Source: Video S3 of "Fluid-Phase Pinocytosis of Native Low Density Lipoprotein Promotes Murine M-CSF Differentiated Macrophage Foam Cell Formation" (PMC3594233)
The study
The authors grow macrophages from mouse bone marrow for about a week with the growth factor M-CSF, and ask how these cells take up native low-density lipoprotein (LDL) and which cell components are involved. One uptake route they examine is macropinocytosis, in which membrane ruffles close to form large fluid-filled vacuoles (macropinosomes).

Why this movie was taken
It is one of two matched movies comparing cells with and without M-CSF. Here wild-type macrophages were incubated for 30 min in serum-free medium with M-CSF (50 ng/ml) and then filmed. Single panel, phase contrast, 20X objective, 37°C; no fluorescent markers, so grey levels reflect optical differences only. Methods give one image every 10 s for 30 min (180 images). No clock or scale bar is visible in the frames shown.

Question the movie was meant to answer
What do the cell edges and any vacuoles in the cells do over time when M-CSF is present?

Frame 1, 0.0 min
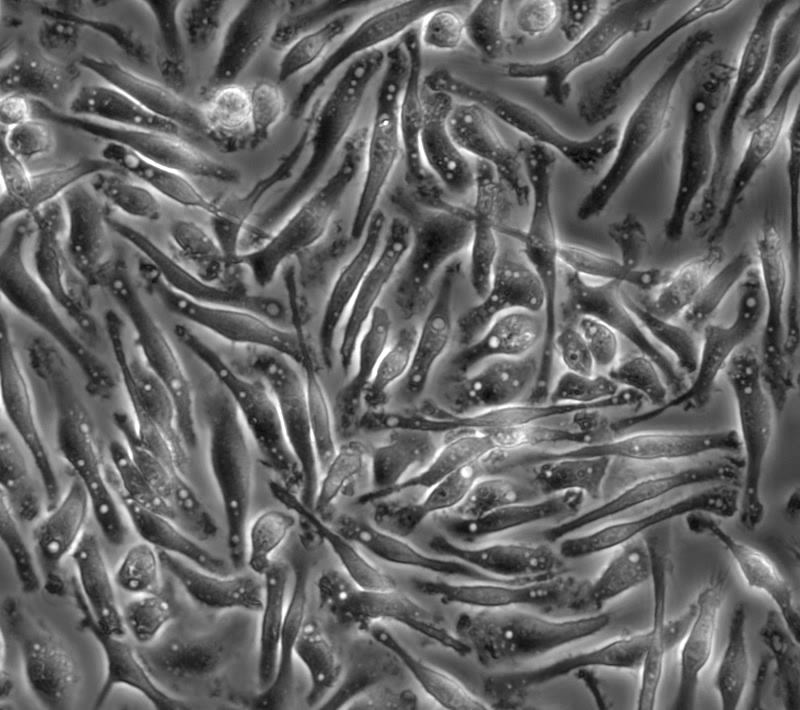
These bone marrow-derived macrophages are professional samplers of their surroundings. In macrophages generally, M-CSF binds its receptor tyrosine kinase, CSF1R, and signals through PI3K and Rac-family GTPases to drive actin assembly that pushes the membrane up into ruffles. Ruffles that fold back and seal trap medium in macropinosomes, which normally move inward, shrink and merge with one another or with lysosomes. Because the trapped fluid carries whatever is dissolved or suspended in it, native LDL could enter this way without binding its own receptor. The movie tests whether edges and vacuoles behave as this route predicts while M-CSF is present.

The cells have already had 30 min of M-CSF, so this is an ongoing response rather than an unstimulated baseline. Most are spread, elongated and polarised, a shape typical of M-CSF-grown macrophages, and a few are rounded. Many cells end in dark, ragged, folded margins, probably ruffles. Round, phase-lucent vacuoles of various sizes sit within these ends and along the cell bodies, as in the neighbouring parallel cells of the close-up. Their low-density look fits fluid-filled macropinosomes, although other vacuoles or lipid droplets remain possible; one frame cannot show whether they came from ruffles or how they move.

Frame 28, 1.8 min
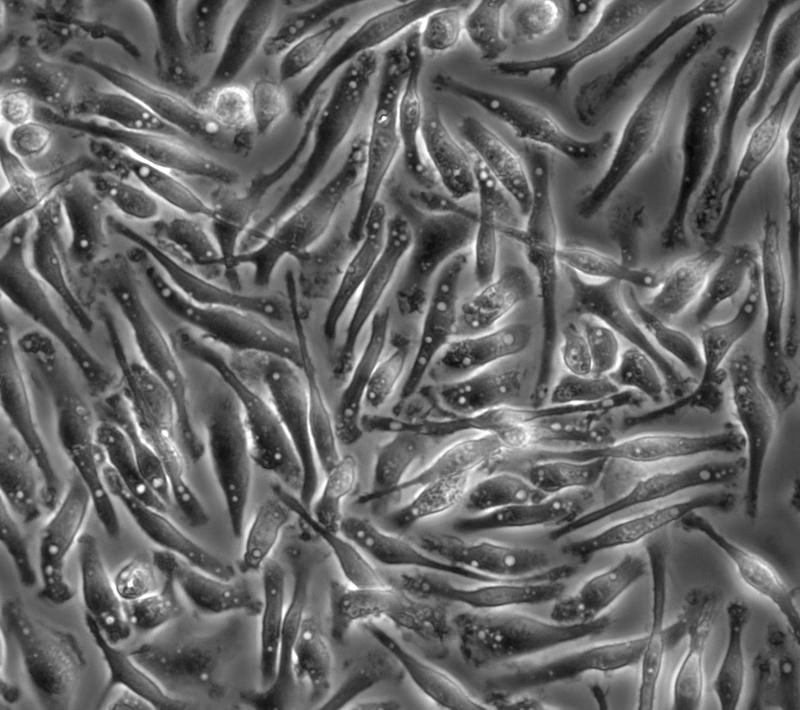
The macrophages are ruffling continuously, in line with sustained CSF1R-driven actin turnover. The ragged folds at many cell ends change shape from one moment to the next, while most long cell bodies hold their position. This supports the earlier reading of these margins as ruffles, because fixed debris would not remodel like this.

Some cells also reshape as a whole. In the centre, one draws in a dark, spread end, then thickens and fills with phase-bright granules by 1.2 min. Contraction, dorsal ruffling or a burst of small vesicles could each explain that. A rounded cell lower down flattens and elongates.

Vacuoles behave unevenly. Several large ones in neighbouring cells last throughout, whereas the brightest one, at the end of the granular cell, is still bright at 1.0 min, turns pale by 1.15 min and cannot be distinguished by 1.35 min, as the granular texture spreads over its place. It may have fused, collapsed or emptied, or been hidden by the folds above it. I cannot yet trace any vacuole back to a closing ruffle, so macropinocytosis remains likely rather than shown.

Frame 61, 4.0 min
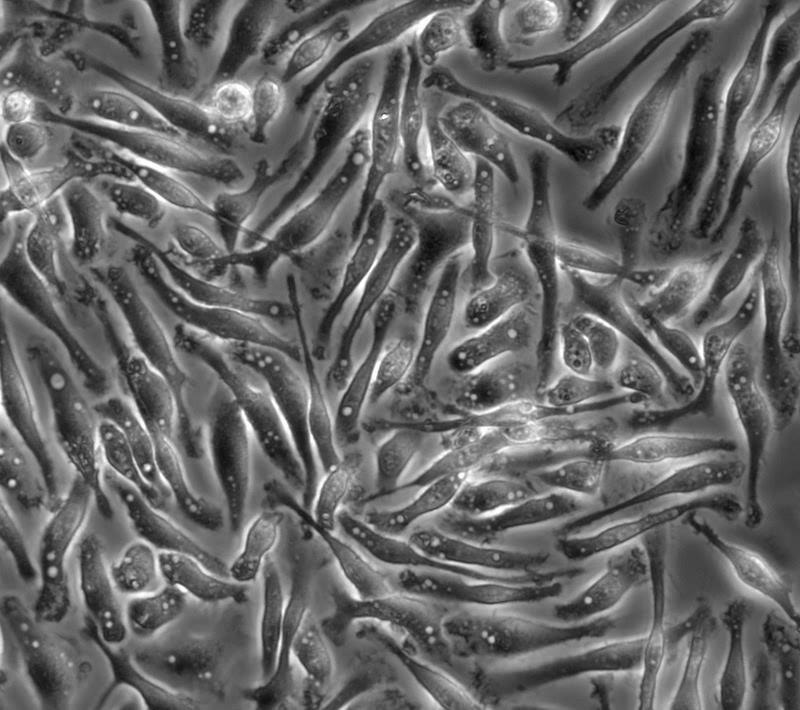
The macrophages now show ruffles giving rise to vacuoles, and those vacuoles fusing. In a long cell on the left, the lobed, ruffled end traps several lucent compartments between its dark folds by 2.0-2.7 min. They round up as the folds clear, two lie side by side at 3.5 min, and by 3.7 min they have become one large oval vacuole that is round by 3.8 min. Swelling or a focus shift would not turn two touching vacuoles into one oval and then a sphere, so this is best read as macropinosome fusion. The final sealing of the folds is still inferred.

Whole-cell shape changes prove reversible within minutes. The granular central cell loses its phase-bright texture from about 2.6 min, and by 4.0 min it is slender and smooth again. So rapid a return fits transient contraction or dorsal ruffling better than a lasting build-up of vesicles. The rounded cell at lower left also flattens, while near the open area at upper right a faint, ragged margin gathers into a compact, folded knob. Unsynchronised cycles of actin protrusion and contraction probably drive these changes, since neighbouring cells act at different times.

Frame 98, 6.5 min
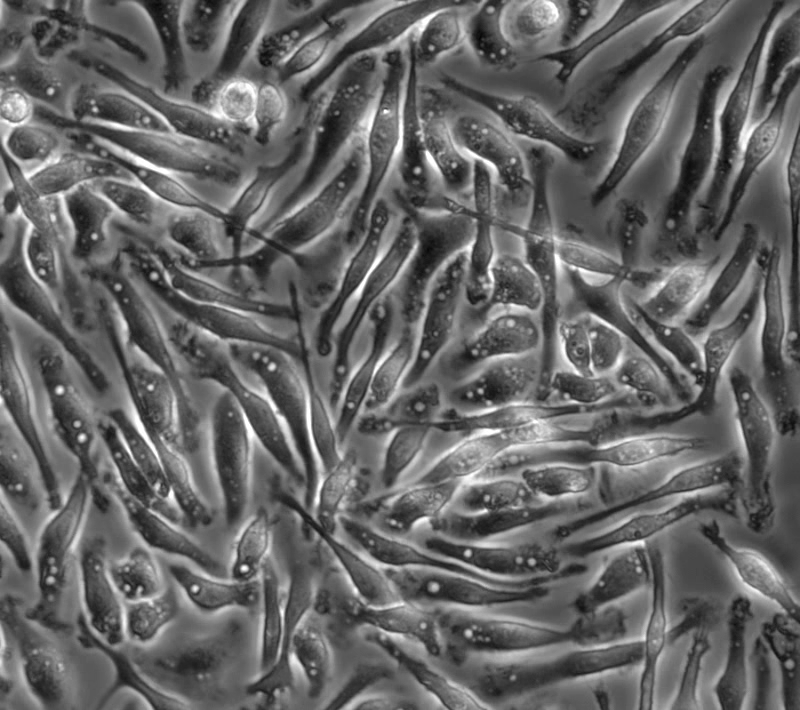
The macrophages give a nearly complete view of a ruffle becoming a macropinosome. In the upper of the parallel cells, a straight fold at one tip (4.2 min) curls into an open loop by 4.4 min and a closed dark ring by 4.5-4.7 min. By 5.1 min that ring holds a round, lucent vacuole, which moves a little inward and grows brighter by 5.5-5.7 min while new folds rise beyond it. Other M-CSF-stimulated macrophages show the same stages, a ruffle closing into a ring within about a minute and then a cup closing (PMC4310286). The last membrane fusion that seals the cup lies below this resolution.

Fusion follows quickly. The new vacuole takes on a two-lobed outline around 5.9 min. Near the other end of the same cell, two touching vacuoles at 6.2 min become one irregular vacuole at 6.4 min and a sphere by 6.5 min.

The large vacuole in the long cell on the left has lost about a quarter of its width since 3.8 min and become brighter, as expected when a macropinosome loses fluid.

Whole-cell remodelling continues too. A tapered cell above the parallel group withdraws its narrow end and becomes a broad oval, while a ragged, flat neighbour compacts, probably through actomyosin contraction and loss of adhesion.

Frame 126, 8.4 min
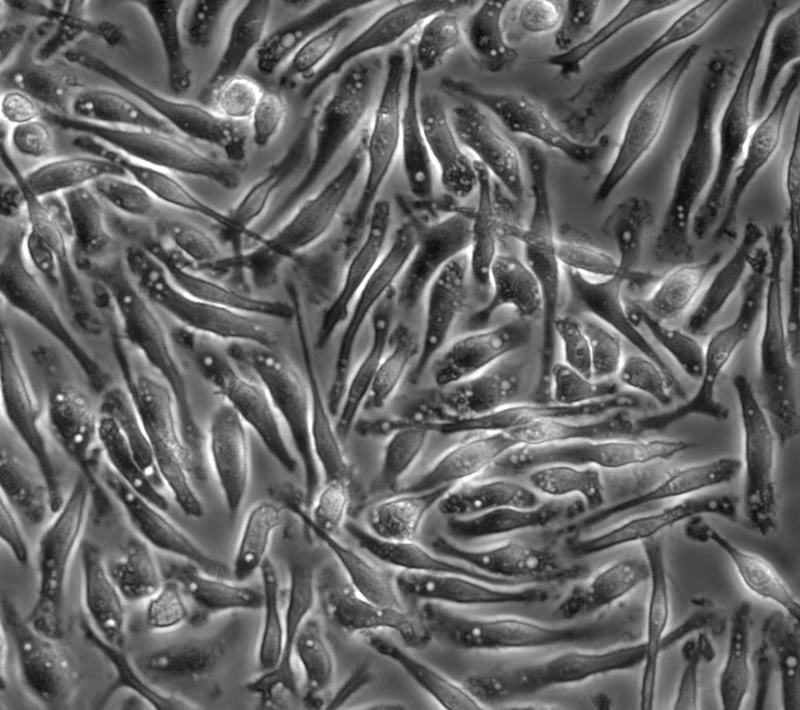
The macrophages combine local ruffling with vesicle appearance, fusion and rapid whole-cell contraction. In the upper parallel cell, the folded tip encloses irregular lucent spaces at 7.4-7.8 min. One becomes an elongated vacuole at 7.9 min, joins its round neighbour as a lobed body at 8.1 min, and is one large sphere by 8.2 min. Ruffle enclosure and fusion therefore follow each other at the same tip within a minute. Irregular folds also rise along this cell's body from 7.8 min, so ruffling is not confined to the ends.

Right of centre, one elongated cell flattens with a dark, irregular margin by 6.9 min, shows many small lucent vesicles by 7.5 min, then pulls into a compact, phase-bright body by 8.4 min. The vesicles show while it is still spread, so contraction alone does not explain its granular look. A burst of macropinosomes is plausible, although dorsal folds could look similar. A small neighbour and a lower-left cell also compact and brighten, probably through actomyosin contraction that thickens them.

Other cells protrude meanwhile. A cell with one large vacuole blunts and extends a lobed tip while the vacuole stays at its opposite end, so the vacuole outlasts the reshaping. The folded knob beside the open area spreads into a broad ruffled end, showing that its compaction was reversible.

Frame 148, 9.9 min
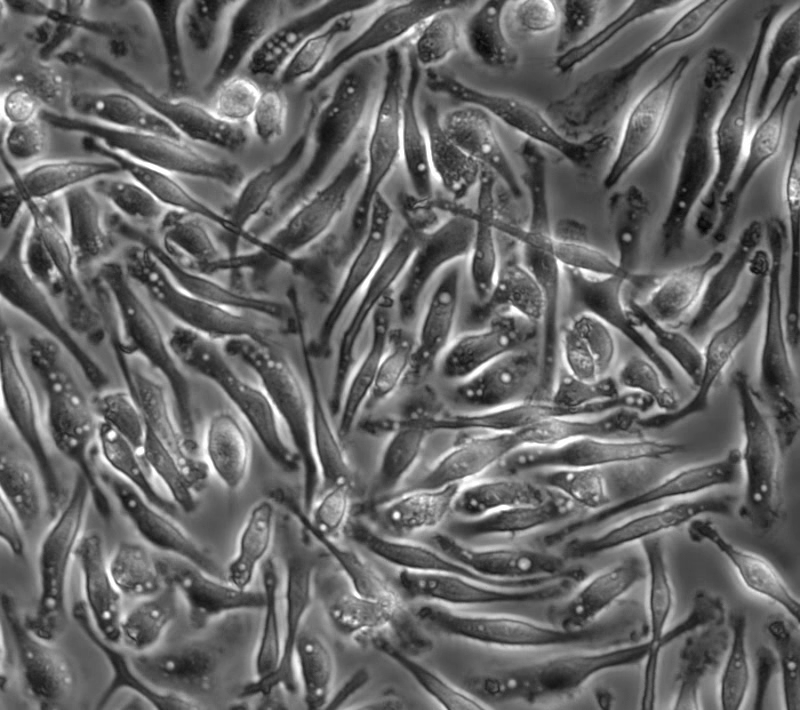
Several macrophages go through a similar sequence at different times: edges fold, then the cell body fills with lucent vesicles. Within the parallel group, a small cell with a hooked end becomes angular by 8.9 min, raises curved folds at 9.2-9.4 min, and is compact and granular by 9.9 min. A comma-shaped cell above it and a flat, ragged cell below the group change similarly. This repetition strengthens the case for bursts of macropinocytosis, although contraction and overlapping dorsal folds could add to the granular look.

The compact granular cell beside the parallel group offers a clue to what follows. Two bright vacuoles and a smaller one lie in a row at 9.1 min, one with a small satellite remains at 9.2 min, and a single larger, brighter vacuole at 9.4 min. Such stepwise replacement by something bigger fits fusion, although no joined outline is caught here.

Near the top left, a ruffled end now holds a cluster of round vacuoles, while the large vacuole that formed by fusion in the parallel group persists.

One cell leaves this behaviour altogether. Left of centre, a long spindle-shaped macrophage withdraws its ends and becomes a smooth, phase-bright oval by 9.9 min. The smooth outline and absence of folds suggest mitotic rounding, though early detachment could look alike.

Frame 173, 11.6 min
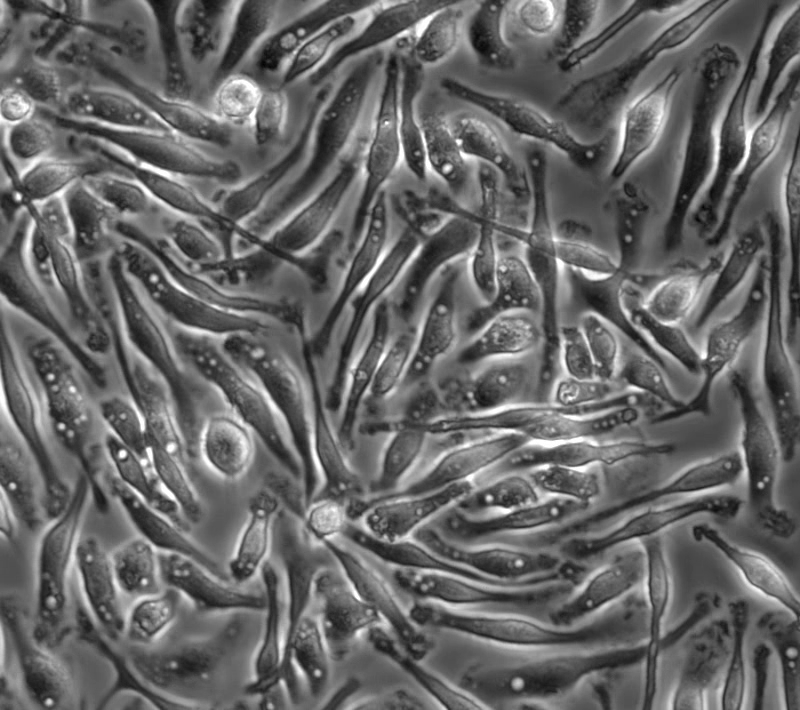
The macrophages now show vacuoles maturing by fusion and by shrinkage. In the broad flat cell along the bottom, a dark ring at the ruffled end at 9.8 min gives way to small vacuoles. By 10.6-10.8 min two equal ones lie side by side, at 11.1 min they share one elongated outline, and by 11.5 min there is a single sphere. That is a macropinosome merger caught in progress. In the ruffled end near the top left, a cluster of many small vacuoles likewise becomes a few larger ones.

The large vacuole in the parallel group keeps its width until about 10.3 min, then loses roughly a fifth of it by 11.6 min. Macropinosomes shrink osmotically as sodium and chloride leave (PMC9203271), which would explain this, although focus could contribute.

The granular state is again transient. Among the small central cells, one with a prominent vacuole raises folds over its end at 10.4 min, then becomes compact and granular, and the vacuole can no longer be distinguished. A granular cell at the left of the parallel group elongates and regains dark, ragged ends, keeping its bright vacuole until about 11.1 min.

The rounding cell left of centre is now nearly spherical and trails fine fibres where it withdrew, as rounding mitotic cells do.

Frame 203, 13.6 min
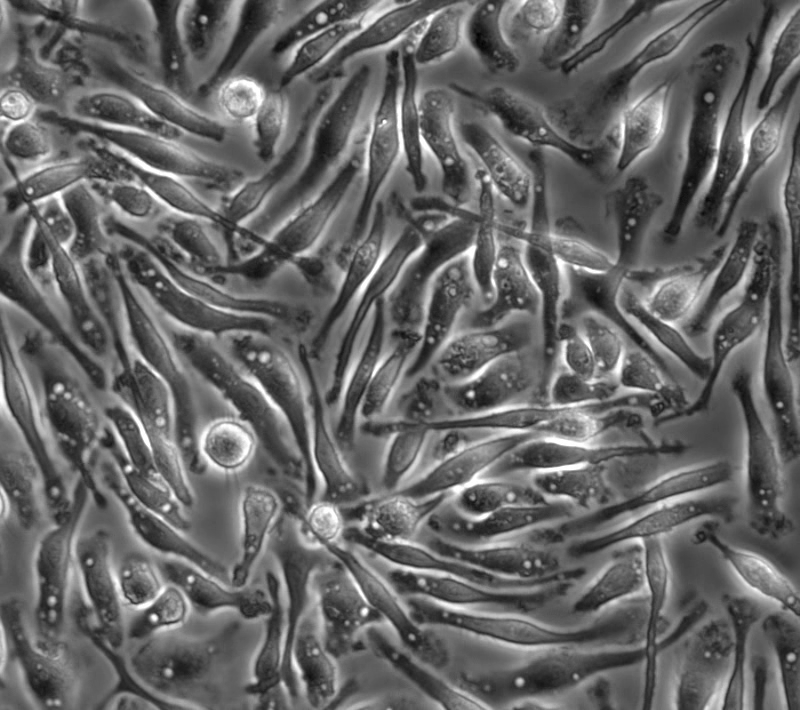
The macrophages show what becomes of the granular state: it resolves into separate vacuoles as cells respread. The teardrop-shaped cell beside the parallel group is densely granular until about 12.3 min, then flattens and elongates, revealing discrete round vesicles clustered toward one end by 12.9-13.6 min. Contraction probably packs these vesicles together, but their persistence argues that the texture is not only surface folding.

Its elongated neighbour ruffles again close to an existing vacuole. Its upper end, which already holds one large vacuole, turns ragged from about 12.1 min, holds a cluster of small vesicles by 12.9 min, and has fewer, larger vacuoles by 13.6 min, as expected if new macropinosomes form and fuse. Neither closure nor a merger is resolved in this cell.

Other cells are at different phases. The upper parallel cell, with vesicles along its margin at 11.6 min, rounds into a bright granular body. The fused vacuole in the broad bottom cell loses about a fifth of its width by 13.5 min while staying sharp and becoming brighter, so it is probably losing fluid.

The smooth cell left of centre is a full sphere by about 12.5 min, and a spindle-shaped cell near the upper right is shortening and brightening in the same way. Both have lost their long tails and show no ruffles, which makes entry into mitosis more likely.

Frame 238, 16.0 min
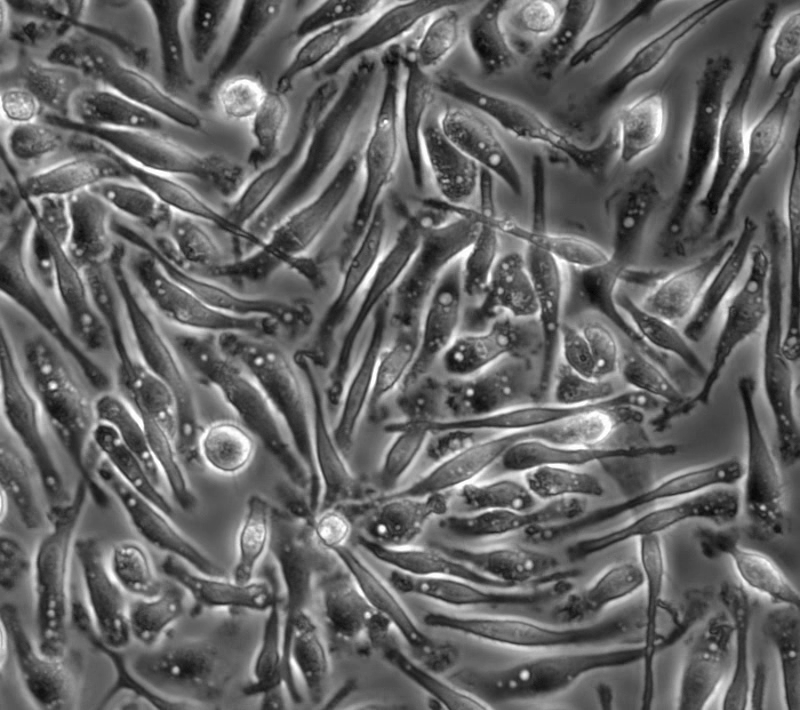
The macrophages give another sequence from many small vesicles to one large vacuole. Beside the small rounded cell at the left of the parallel group, a granular macrophage loosens and has a row of bright vesicles along its spread margin by 14.0-14.5 min. It compacts by 14.8 min, and its brightest vacuole becomes elongated and irregular at 15.0-15.3 min, then round and wider by 15.5 min, as expected if a neighbouring vesicle has fused with it. The cell flattens from 15.6 min and raises a new folded protrusion while that vacuole persists.

Above the group, a broad cell brings two vacuoles together: separate at 15.8 min, they form one two-lobed body at 16.0 min, which is fusion in progress.

A nearby elongated cell replaces a cluster of small vesicles near its end with one larger vacuole by about 14.8 min, which lasts to 16.0 min. A neighbouring triangular cell shows bright vesicles at its edge at 15.2 min, then many throughout its body, consistent with uptake at the margin followed by inward transport. Neighbours remain unsynchronised, so vacuole production continues across the population.

The upper-right cell goes on rounding, its long ends reduced to short points, while the left-of-centre sphere stays smooth.

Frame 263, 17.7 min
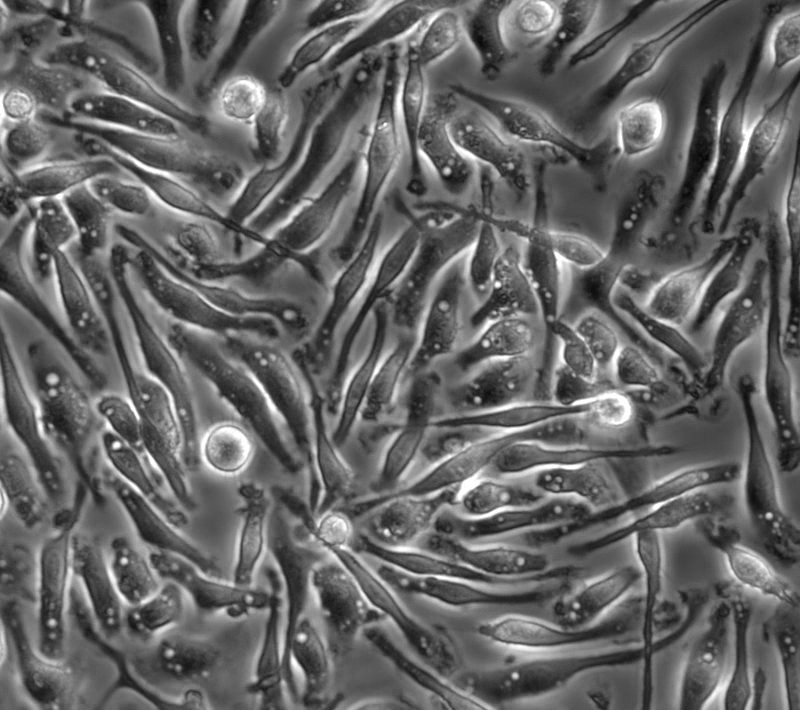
The macrophages keep cycling between granular and spread states, while their large vacuoles shrink steadily. In the broad cell above the group, the two-lobed body becomes one sphere by 16.2 min, completing the merger, and then narrows by about a quarter by 17.5 min. In the vacuolated cell touching the small rounded cell, the dominant vacuole also loses about a quarter of its width between 15.5 and 17.5 min, and is smaller but still present at 17.7 min, while a ragged protrusion forms at the opposite end. Gradual narrowing of both fits macropinosomes losing fluid and membrane.

A vesicle-filled cell in the parallel group becomes compact and granular by 16.5-16.9 min, then extends irregular folds from one end and flattens by 17.7 min, completing the cycle in under two minutes. Above the group, the broad cell's narrow end fills with small vesicles by about 17.1 min before it compacts, again consistent with macropinocytosis preceding contraction.

Two closely apposed cells nearby separate, and a long cell near the bottom shortens and thickens, probably through actomyosin contraction with loss of adhesion. The upper-right cell has become a compact, smooth, bright body with only one short point left, which fits mitotic rounding.

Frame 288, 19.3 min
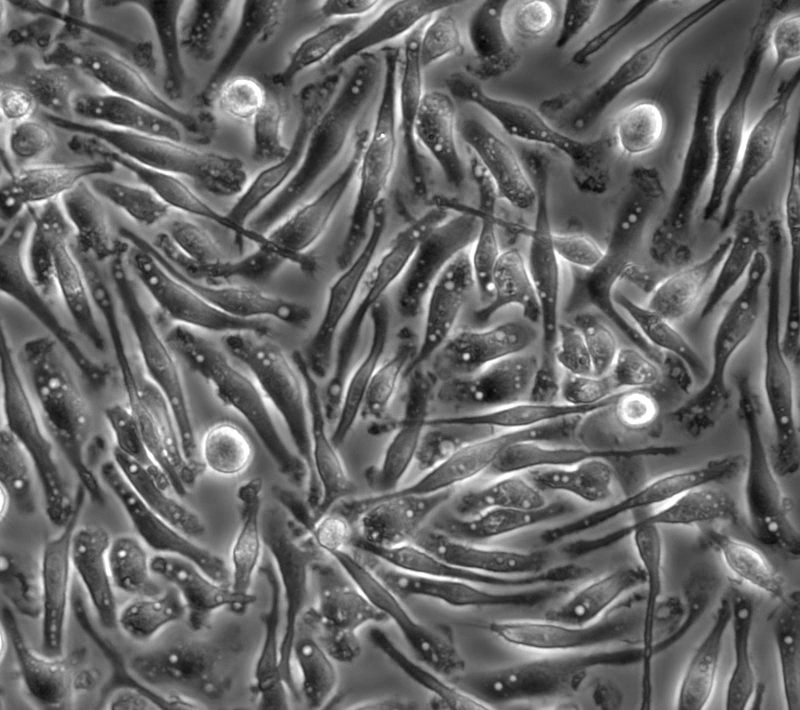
The macrophages keep producing granular bursts, and these can develop within about a minute. Beside the bright rounded cell, a small angular cell with dark ends at 17.9 min turns granular by 18.5 min and compacts around several round vacuoles by 18.8 min. The small cell just left of it follows. Here vesicles and compaction appear almost together, so this example does not show uptake coming first.

At the right of the parallel group, another cell fans out with a granular margin at 17.9 min, then narrows into a smooth, lobed body by 19.3 min. Its neighbour above the group, granular and oval at first, flattens and extends its narrow end while keeping its bright vacuole, so that vacuole survives respreading. Near the top left, an end that held small vacuoles throws up a ring of curved folds by 19.0 min, suggesting repeated ruffling at one site.

The bright rounded cell becomes smoother and more spherical, through loss of adhesion or mitotic rounding. The upper-right cell is now a smooth sphere like the one left of centre, and a third at the far upper corner has rounded too. Several cells have thus left the ruffling cycle, probably to enter mitosis.

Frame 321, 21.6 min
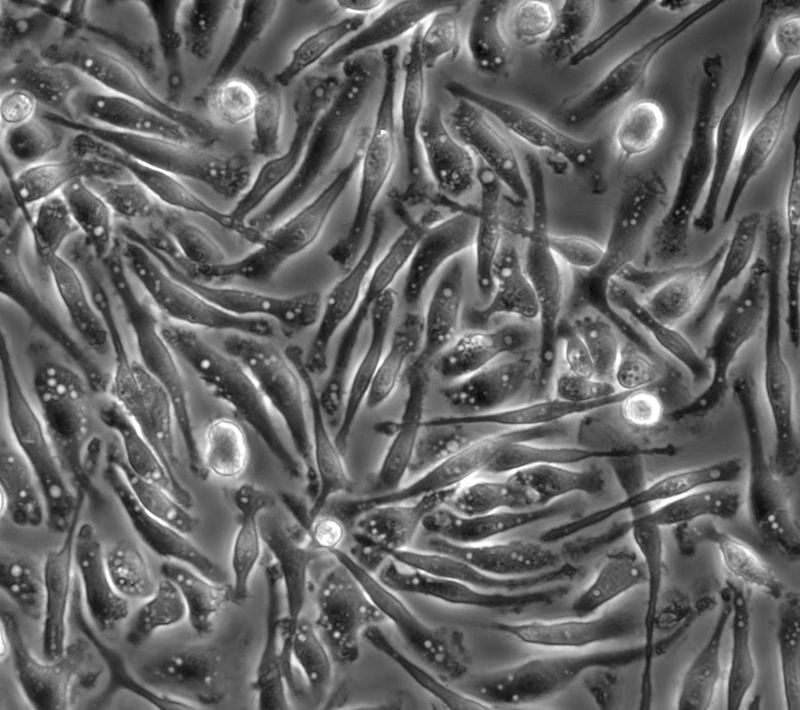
The macrophages show another ruffle closing into a vacuole. Next to the smooth sphere left of centre, a slender cell's tip raises an arched fold at 19.6-19.9 min that encloses a bright space by 20.0-20.2 min. The arch collapses onto the tip at 20.4 min, and a round, bright vacuole sits there by 20.7 min and persists. A cup trapping fluid explains this best, although the instant of sealing is not visible.

The granular cycle repeats within minutes. The lobed cell at the right of the parallel group draws in its lobes, is a compact granular oval by 20.5-20.8 min, and by 21.6 min has elongated again, with vesicles gathered toward one end. Above the group, an oval cell shows vesicles near one end at 19.7 min, before its body becomes granular by 20.5 min, so here vesicles precede the compact state. A broad cell at far left builds a cluster of larger round vacuoles at one end, as accumulating or fusing macropinosomes would.

Below the parallel group, a cell's prominent vacuole loses about a third of its width between 19.2 and 21.6 min and becomes fainter, but is still there as the cell broadens.

The left-of-centre sphere lengthens and dents on one side by 21.6 min, an early sign of cytokinesis.

